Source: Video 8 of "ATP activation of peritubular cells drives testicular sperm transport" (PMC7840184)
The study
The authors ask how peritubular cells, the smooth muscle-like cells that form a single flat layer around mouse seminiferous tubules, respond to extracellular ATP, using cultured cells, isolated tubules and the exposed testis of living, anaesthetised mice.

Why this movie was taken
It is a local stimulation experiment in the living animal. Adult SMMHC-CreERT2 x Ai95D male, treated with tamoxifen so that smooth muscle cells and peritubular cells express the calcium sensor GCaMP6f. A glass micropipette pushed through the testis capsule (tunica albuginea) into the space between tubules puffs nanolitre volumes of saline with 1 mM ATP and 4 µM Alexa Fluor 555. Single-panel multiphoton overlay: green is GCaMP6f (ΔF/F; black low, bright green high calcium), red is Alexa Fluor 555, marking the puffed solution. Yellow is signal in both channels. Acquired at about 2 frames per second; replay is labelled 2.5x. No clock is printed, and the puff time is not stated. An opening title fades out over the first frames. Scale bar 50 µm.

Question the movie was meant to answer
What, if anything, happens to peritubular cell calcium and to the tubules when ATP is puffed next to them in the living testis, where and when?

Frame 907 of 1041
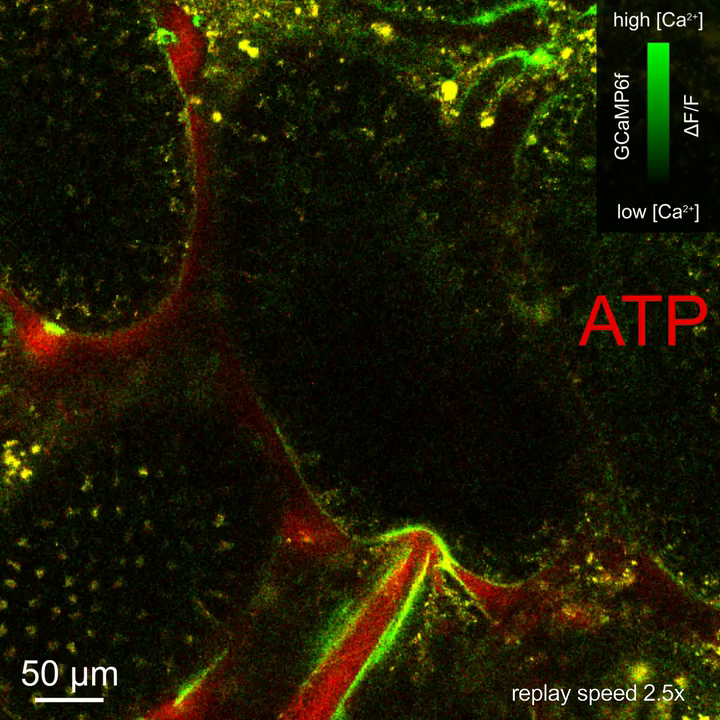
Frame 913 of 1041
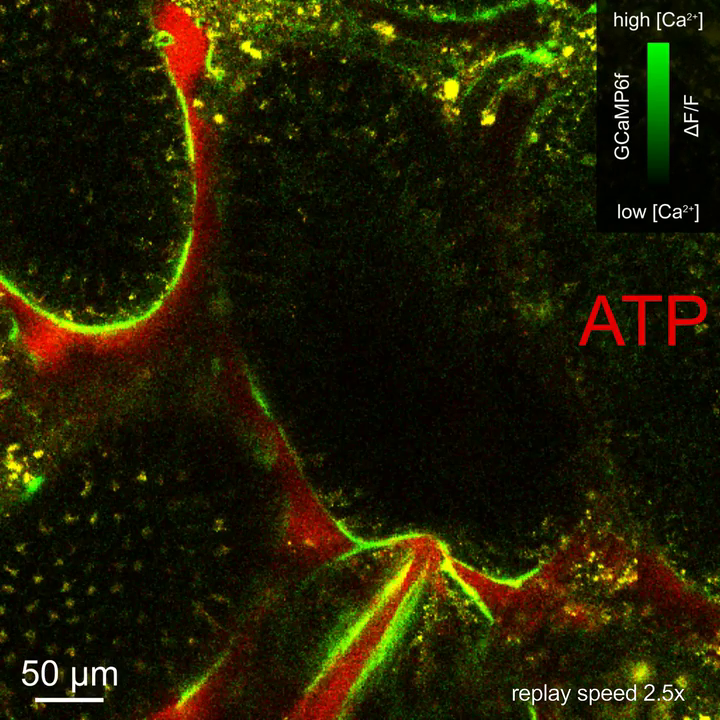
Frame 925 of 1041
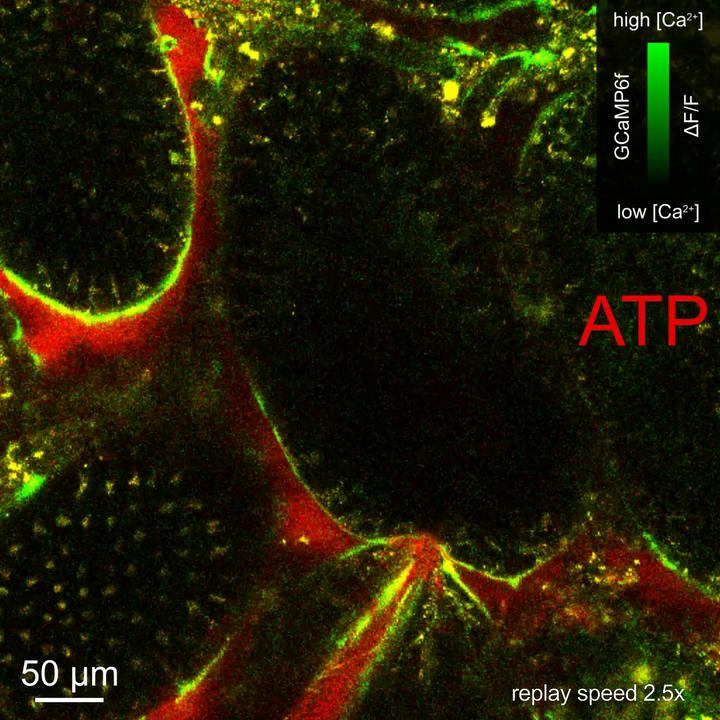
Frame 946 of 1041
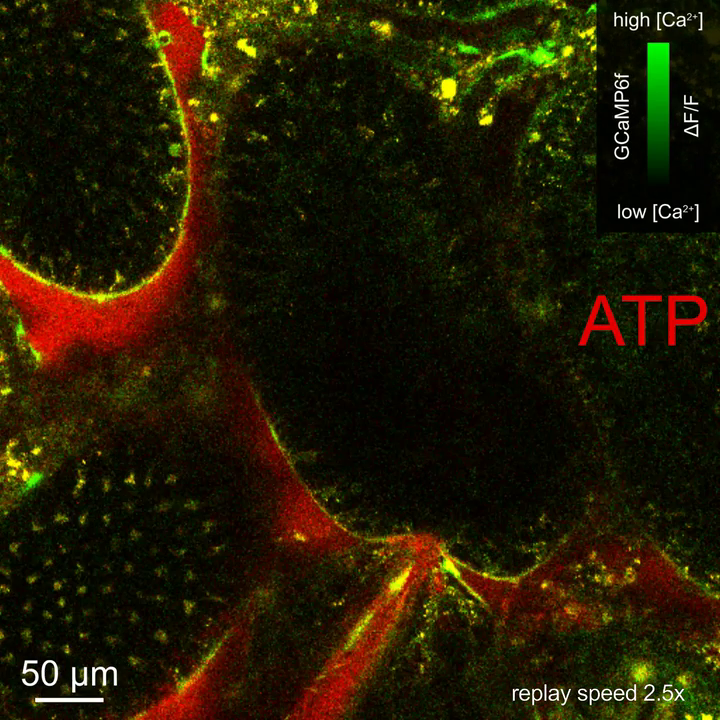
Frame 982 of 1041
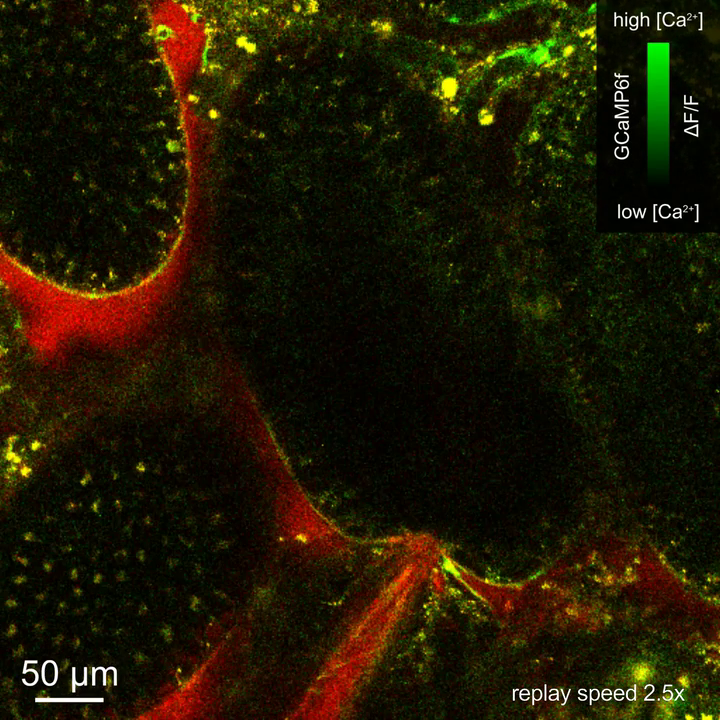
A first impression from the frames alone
One-sided contraction: both stretches of tubule 1's wall light up, but mainly the lower arc moves in. Seen: at 913 GCaMP6f rises along the lower arc and the flank facing tubule 2, yet the lower arc moves inward by roughly 25 µm from 913 to 946-982 while the flank shifts only a few micrometres. Inference: calcium alone does not set local displacement. Space outside the wall, fibre orientation, attachment to tubule 2, or bending of a tubule that curves through the plane may decide where it indents. Asymmetric indentation would move contents differently from a symmetric ring constriction.

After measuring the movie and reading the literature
One-sided squeeze is partly the tubule shifting
After ATP was puffed beside one sperm-producing tubule in a living mouse, its lower end pulled in about 30 µm and its side wall only 6-13 µm; roughly half of that difference was the tubule's own shift, the rest remained, and the side wall also showed less calcium signal.

This concerns one tubule, one puff and one plane. No depth series exists, so whether the tubule narrows evenly all round cannot be tested, and correction for body shift does not remove the asymmetry completely.

When ATP reaches tubule 1, its muscle-like wall lights up and the outline changes over several seconds. The first reader is right about the screen: the lower arc moves in about 30 µm, peaking near frame 965, and the wall facing tubule 2 only 6-13 µm. About half of the arc's travel is recovered by the end.

Two facts change the meaning. First, the tubule does not stay put. As dye arrives, before most of the arc lights, its interior shifts about 12 µm up and 6 µm left as a near-rigid block, and it keeps sliding during the contraction. Tubule 3 slides about 20 µm sideways. At frame 945, subtracting a single rigid shift turns 28.7 / 11.0 / 5.5 µm (arc, mid-flank, upper flank) into 23 / 15 / 11. Subtracting local content motion gives 19-23 / 17-18 / 11-12. So roughly half of the one-sidedness is body shift. The upper flank still moves only about half as far as the arc, and by frame 1039 the correction makes little difference. The pre-puff null has a bias of 1-2 µm, mostly in the flank's favour, and contents can flow relative to the wall.

Second, calcium is not equal: the flank's green increase is about half to two-thirds of the arc's, on a display that saturates. The movie cannot show that calcium and indentation are uncoupled. Equally, the bright corner moves less than the arc in the laboratory frame, so calcium is not shown to explain the rest.

Geometry adds a caution. Fig 7E outlines tubule 1 as elongated, with this arc as its blunt end. An end is being compared with a side. That oblique cutting enlarges the end's travel is inference.

Puff pressure may cause the early shift but fits the slow, partly reversing squeeze poorly; the same-field saline puff is reported to cause no contraction.

Other movies give limited help. In Video 2, patch tracking shows both walls shifting the same way, but edge matching agrees clearly on one of three lines. Video 3 is unresolved. The authors' Fig 3A does show both walls shifting together.

Fig 7F already displays the unequal outline without comment. The observation stands; unequal wall motion is partly supported; its cause is untested.

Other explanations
1. True unequal indentation from free space or attachment to tubule 2. For: upper flank stays at about half of the arc in every frame of reference; the dye-filled gap below tubule 1 widens. Against: mid-flank is close to the arc after local correction; weaker flank calcium is an alternative. About 20% as main cause; it could explain the residual.
2. Unequal calcium drive. For: net green 74-95 at the flank versus 134-141; correlation 0.51. Against: clipped ΔF/F display, dye colour in green, dependent points; the corner is as bright as the arc yet moves less in the laboratory frame. About 30% as part-cause. This is why calcium and indentation cannot be called uncoupled.
3. Pressure from the puff. For: interior shifts 12 µm as dye arrives. Against: later wall motion builds over seconds and partly reverses with dye present; the same-field saline puff is reported without contraction, though its displacement was not measured here. Probably the early shift only.
4. Fibre orientation: no evidence either way.
5. Tracking artefact. Against: dye edge and GCaMP peak mostly agree, forward-backward checks, null of 2 µm or less at 40 µm depth by region-wide tracking.

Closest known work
PMC7840184 (source, opened) is nearest: same event in Fig 7F, whole-tubule displacement in Fig 3A, passive movement in Fig 7B. Left as new: the wall-by-wall numbers and the subtraction of body shift, for one tubule.
PMC13399359 (2026, opened by keyword passages): uses the source's intravital method, applies optical flow to cut out contractions and movement; no asymmetry analysis in the passages returned.
PMC3765674 (opened, abstract only): irregular fine wall contractions in isolated tubules; no calcium, not in vivo.
Ellis 1981 and Worley 1985 (rippling, local indentations) are cited by the source; not opened.

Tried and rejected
Direct matching to the pre-puff average failed near the wall. Content reference at 30 µm gave no tracks at arc or corner. My first draft said most of the asymmetry fades; the rigid-shift test supports only about half, so the claim was narrowed. A check returned no output. Video 2: patch tracking had both walls moving the same way; edge matching gave line 0 +4.4 / -13.7, line 1 -8.0 / -14.2, line 2 -6.5 / -1.2 µm, and line 0 disagrees with its kymograph, where the first edge moves outward. Video 3: my reading by eye that both edges move in was not borne out; matching gave -8.1 / -5.6 and -8.1 / -11.2 µm, so it is left unresolved. Video 6 walls were not tracked. Five literature searches found no paper on one-sided wall contraction.

